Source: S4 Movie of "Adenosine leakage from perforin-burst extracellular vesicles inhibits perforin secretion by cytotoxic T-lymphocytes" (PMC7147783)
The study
The authors collect extracellular vesicles (EVs) from the human breast cancer cell line MDA-MB-231-luc-D3H2LN, ask how they respond to perforin, the pore-forming protein secreted by cytotoxic T-lymphocytes, and profile the metabolites they carry.

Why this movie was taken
It follows EVs from cells cultured with IFN-γ after perforin was added; other movies cover EVs from vehicle-treated cells and a CaCl2-only control. Isolated EVs (14 ng in PBS) were left to settle on mica, washed and imaged unlabelled in liquid at 21°C by high-speed atomic force microscopy. CaCl2 was injected first, then perforin (1 µL of 20 ng/µL into about 150 µL). There is no fluorescence: the single panel is a surface scan, and the colour presumably codes height (brighter = taller; the paper gives no colour scale). The scan area is 1000 × 1000 nm (200 × 200 pixels, about 5 nm per pixel). The movie starts 1475 s after perforin addition; images were taken at 1 per second and play at 10× speed (66 frames, about 65 s). No clock is printed.

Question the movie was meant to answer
Do the shape, height or integrity of individual EVs change in the presence of perforin, and if so, how and when?

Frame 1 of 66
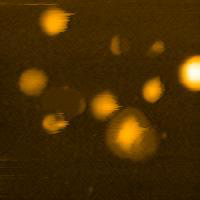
Extracellular vesicles are membrane-bound packets shed by these breast cancer cells: a lipid bilayer studded with proteins encloses a small volume of cytosol-derived cargo, including metabolites. Settled on mica, an intact vesicle is flattened by adhesion but held up as a dome by its contents and membrane stiffness. Perforin from cytotoxic T cells binds phospholipid membranes in a Ca²⁺-dependent way, which is why CaCl2 went in first; in other work it then inserts and assembles into ring- or arc-shaped pores roughly 10–20 nm wide. The experiment asks whether such attack makes vesicles from IFN-γ-treated cells leak, deform or collapse.

Almost 25 minutes after perforin addition, the population is mixed. Several vesicles still stand as smooth domes about 100–150 nm across (broadened somewhat by the tip), and one at the edge is much taller, so many have kept their volume. The largest, about 260 nm wide, has a tall core on a broad, low skirt, perhaps a partly spread vesicle or a smaller one resting on or inside it. A thin, flat patch beside two domes is probably bilayer left by a vesicle that has already opened. Perforin could have caused this, but so could adhesion to mica, calcium or tip force; individual pores are not resolved.

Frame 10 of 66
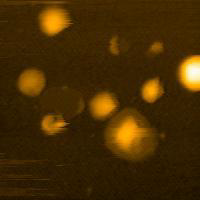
No vesicle has visibly collapsed or spread over these 9 s. The domes keep their outlines and very nearly their apparent heights, so any perforin on their membranes is not emptying them measurably on this timescale. The flat patch neither grows nor shrinks, as expected of an opened bilayer already adhered to mica, and the notched vesicle beside it stays open on one side.

The largest vesicle is less steady. Its low skirt stands taller around the core in single scans at about 3, 5 and 7 s, each time starting abruptly along one scan line and gone again by the next scan; now only short raised streaks remain beside the core. Because its outer margin does not move, this is a repeated, reversible flicker rather than lasting swelling or rupture. It suggests a soft, slack membrane over fluid, with a stiffer core, rather than bilayer spread flat on the mica. Such slackness could follow partial leakage through pores, but the onset along scan lines suggests that the tip is involved, intermittently pressing or releasing a loose membrane.

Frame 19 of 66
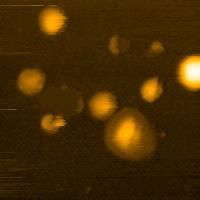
The vesicle population keeps its structure for another 9 s. The intact domes hold their footprints and apparent heights, so none has visibly lost its contents, and the ragged, varying trailing edges on several are probably tip tracking rather than membrane shedding.

The largest vesicle is still the most mobile. The raised streaks beside its core are gone within a second, then a lower shoulder appears along the same flank and persists in varying form, while the outer margin stays put. The material under or in that membrane is probably soft and shifting, as in a slack envelope around a denser core. Tip pressure could also produce this, and nothing here shows fluid escaping.

Some smaller vesicles look already damaged but stable. One is a crescent beside a thin, flat disc, plausibly a partly collapsed vesicle with part of its wall still standing. The notched one stays open without spreading. If perforin caused these defects, it did so before this interval.

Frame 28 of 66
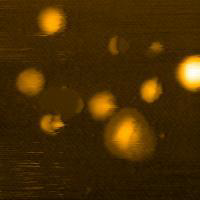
The vesicles again hold their structure. The smooth domes keep their footprints and apparent heights, the crescent and notched vesicles neither heal nor open further, and the flat patch does not spread. Any perforin in these membranes is therefore not causing visible new collapse, although small pores could leak solutes without changing the outline.

The largest vesicle flickers once more. In three successive scans, from about 24 to 26 s, its lower skirt stands taller, then it sinks back by 27 s, while its outer margin stays put. The raised region starts abruptly along a scan line, so the tip is probably involved: a compliant envelope may pop up when pressed less, or be lifted as the tip crosses it. That supports a soft skirt around a stiffer core, but weakens any reading of the flicker as perforin-driven swelling.

Streaks recur over the bare mica below the notched vesicle, densest in separate scans around 19, 22 and 25 s. They may be loosely held material swept by the tip, or scan instability; no vesicle is seen releasing it.

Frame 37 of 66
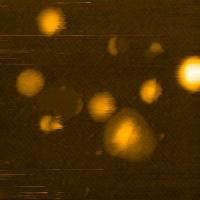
The vesicles keep their volume through another 9 s: the domes hold their footprints and apparent heights, and the crescent, the notched vesicle and the flat patch stay as they were. At roughly 25 minutes after perforin addition, any pores present are still not producing visible collapse. The damaged forms look like settled end states rather than stages of ongoing rupture.

The one lasting addition is a particle about 20–30 nm across on the mica, close to the lower margin of the largest vesicle. It is absent at 27 s, caught as a faint streak at 28 s, well formed at 29 s and still there now, so it has stuck to the surface. It could be a protein aggregate, a membrane fragment or a very small vesicle, settling from solution or pushed there by the tip. The neighbouring vesicle shows no matching loss, so nothing indicates that it was shed.

That largest vesicle's skirt is smoother now, with a low shoulder beside the core and an unchanged outer margin, in keeping with a soft but unruptured envelope.

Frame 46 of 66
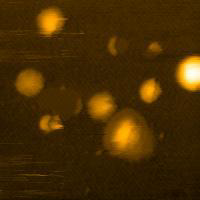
The vesicles stay unruptured for another 9 s, but one of them has been sinking slowly. The dome beside the largest vesicle now stands about a tenth lower than at the start, while the other domes differ by about 5% or less and the very tall one not at all. Slow leakage, gradual spreading onto the mica or repeated tip pressing could each lower a dome like this. The crescent's wall looks ragged at 44 s but whole again at 45 s, which fits unsteady tip contact better than membrane breaking and resealing.

The persistence of the notched and crescent forms is informative. A free bilayer edge is energetically costly and would tend to reseal or spread, so these openings are probably held by adhesion to mica, by stiff protein cargo, or by protein lining the rim. Perforin arcs could do the last, but none is resolved here.

In the largest vesicle, the shoulder beside the core shifts slightly between scans while the broad skirt remains, still consistent with soft contents inside a largely stationary envelope. The small particle near its lower margin has stayed put, supporting firm attachment to the mica.

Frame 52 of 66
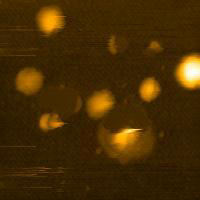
The largest vesicle is now rupturing, the first collapse seen here. Its envelope is disturbed along the margin near the neighbouring dome at 49 s, with a faint film already spreading past the old edge. By 50 s that side has dropped to a thin, flat sheet, the edge of the raised part having retreated about 75 nm; by 51 s roughly a third of the footprint is down. The sheet also reaches about 50 nm beyond the old margin, so membrane has spread onto fresh mica. Probably the upper membrane tore, fluid escaped and the opened bilayer adhered. Its apparent height matches the older flat patch, which supports reading that patch as an opened vesicle.

The tall, sharp rim at the front may be membrane folding or rolling back. At 50 s the front lies almost exactly along a scan line, so the tip is probably helping to peel or push it. The front has reached the core, whose near side is flattened or pushed back, weakening the idea of a separate, stiff body. The far side remains raised.

The neighbouring dome responds at once: its facing margin draws back 20-30 nm and its round outline becomes oval, with no loss of height. The two membranes were probably in contact. Perforin may have weakened the slack envelope, but the tip could have torn it.

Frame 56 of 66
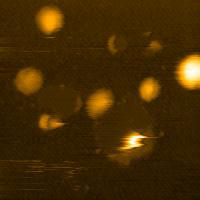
The largest vesicle continues to empty and flatten, now more slowly than in the first burst. The thin sheet, probably bilayer stuck to mica, advances unevenly until 54 s, then only slightly between 54 and 55 s. It now occupies just over half of the old footprint, leaving a low raised fringe along the far and lower margins, and it has spread past the old edge on the cleared side.

The remaining material has gathered into a compact heap beside that fringe, with an apparent height about one and a half times that of the former core. An opened vesicle cannot hold such height by internal pressure, so this is probably retracted, folded membrane with trapped cargo, some of it pushed there ahead of the front. Its jagged edges, changing between scans, suggest loose material that the tip drags and exaggerates.

The neighbouring dome keeps its height but not its shape. Its side facing the sheet draws back roughly another 10 nm, so it is being deformed by the spreading membrane, by loss of a contact that supported it, or by the tip. The more distant domes do not change, so the failure remains local, with perforin weakening and tip force both still possible.

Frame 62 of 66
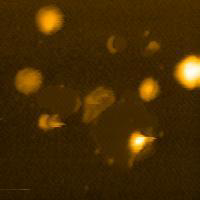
A second vesicle has now failed: the dome beside the ruptured one loses nearly half its apparent height between 55 and 58 s, in similar steps from scan to scan, then levels off. This follows the reshaping of its sheet-facing side that began with its neighbour's rupture. As it sinks, it lengthens by about 35 nm along the edge of the sheet and bulges slightly away from it, leaving a low, wrinkled body with ridges across its top. It remains thicker than the flat sheet, so it probably leaked and sagged with both membranes and some cargo retained, rather than tearing wide open. Its side facing the sheet stays sharply bounded and continues to draw back.

The largest vesicle finishes clearing. Its lower fringe disappears mostly between 59 and 61 s, leaving a small particle and a narrow tail, while the heap becomes more compact and smoother-edged, as expected of membrane folded into a clump.

Two adjacent losses within seconds, the second preceded by a shape change at the first rupture, point to mechanical coupling between touching vesicles, with perforin damage possible in both. The other domes keep their height, which argues against a general change in tip force, although scan noise at 55 s clears by 56 s and a brief tip effect cannot be excluded.

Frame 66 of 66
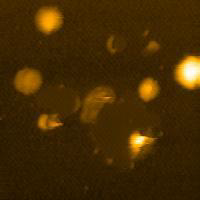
The second failed vesicle is settling into a thin crescent around the ruptured one's sheet. Its margin facing the sheet changes from nearly straight to concave, most clearly between 63 and 65 s, pulling back about 10 nm at mid-length and up to 25 nm nearer one end, while its far side stays put. The new edge roughly follows the sheet's round outline. The strip it has vacated, part of its own former footprint, stands at the same height as the sheet and above bare mica. So its upper membrane is probably peeling back and leaving adhered bilayer, as in its neighbour; alternatively, the first vesicle's sheet has extended beneath it. Most ridges smooth out, leaving streaks near the sheet-facing edge that are probably loose membrane catching the tip.

The heap stays tall, but its narrow tail thins and breaks up, leaving a small particle at the old margin.

Intact domes, including the tallest, keep their height to the end. Individual vesicles therefore do lose integrity with perforin present, late and unequally, but this movie alone cannot separate perforin from tip damage; the CaCl2-only control matters.

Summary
Each extracellular vesicle is a bilayer packet flattened onto mica and held up as a dome by its contents and membrane stiffness. Perforin can bind such membranes with Ca²⁺ and assemble pores (PMC8704153), but no pores are resolved here. When recording starts, 1475 s after perforin addition, intact domes already sit among a flat patch, a crescent and a notched vesicle, all damaged before recording or during deposition.

For about 49 s the outlines hold, although the largest vesicle's low skirt flickers reversibly, suggesting a slack envelope, and the dome beside it sinks by about a tenth. At 49–50 s (about 1525 s after perforin) the largest vesicle ruptures from the side nearest that dome. A thin sheet, probably adhered bilayer, spreads about 50 nm past the old margin and replaces just over half of the footprint by 55 s, while the remaining membrane and cargo gather into a tall heap. The neighbouring dome becomes oval within a second or two of the rupture, loses nearly half its height between 55 and 58 s, and by 63–65 s is a low crescent around the sheet. Four other domes stay tall.

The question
Yes: individual vesicles change in shape, height and integrity, though only two collapse during this recording. The largest tears and flattens from 49–50 s (compare frames 49, 51, 52 and 56). Its neighbour is reshaped from 50–51 s without losing height (frames 49 and 52), then sinks from 55 s and reshapes to the end (frames 56, 59, 62 and 66). The first loss is abrupt and then slows; the second is stepwise over about three seconds. Intact domes could still be leaking solutes unseen.

The movie answers whether, how and when clearly for these vesicles, but the role of perforin only partly. In the authors' CaCl2-only movie, three vesicles from vehicle-treated cells sank slowly, by roughly 10–30% over about 300 s, but none burst; slow sinking therefore does not need perforin. In their vehicle-plus-perforin movie, vesicles also opened to a thin sheet beside a raised remnant, so this form of bursting is not special to IFN-γ. The control is short, with few vesicles of the other type, and tip force remains a possible trigger: the first rupture front lay along a scan line.

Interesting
1. The largest vesicle, with the slackest-looking envelope, failed first. Partial leakage may have softened it, or its size and softness may have exposed it to the tip. Confidence is low with one example. Force mapping before and after perforin, with and without the protein, would test whether softening precedes rupture.

2. The neighbour changed shape as the first vesicle ruptured, failed about 6 s later and ended curved around its sheet, leaving bilayer-thin ground where it drew back. The small crescent beside a thin disc looks similar from the start, so it may record an earlier event of this kind. The timing and curved fit make contact or shared membrane likely, but whether this caused the collapse is uncertain. Rupturing one of two touching vesicles deliberately, compared with separated pairs, would test it.

3. The ruptured vesicle's remains form a heap about one and a half times as tall as its former core, and it persists to the end. It could be folded membrane held by protein cargo, although tip sweeping may have built it. The heap itself is clear; its composition is unknown. Membrane and cargo dyes, or repeat scans at lower force, could distinguish these.

4. In the authors' overlapping later movie of this same field, a third dome, well away from the first pair, sinks by about a quarter over two minutes and then halves within one or two scans, about 1660 s after perforin. Gradual sinking also preceded the second collapse here, so it may mark vesicles about to fail, although control domes sank without bursting. Following many domes with and without perforin would test whether sinking predicts rupture.

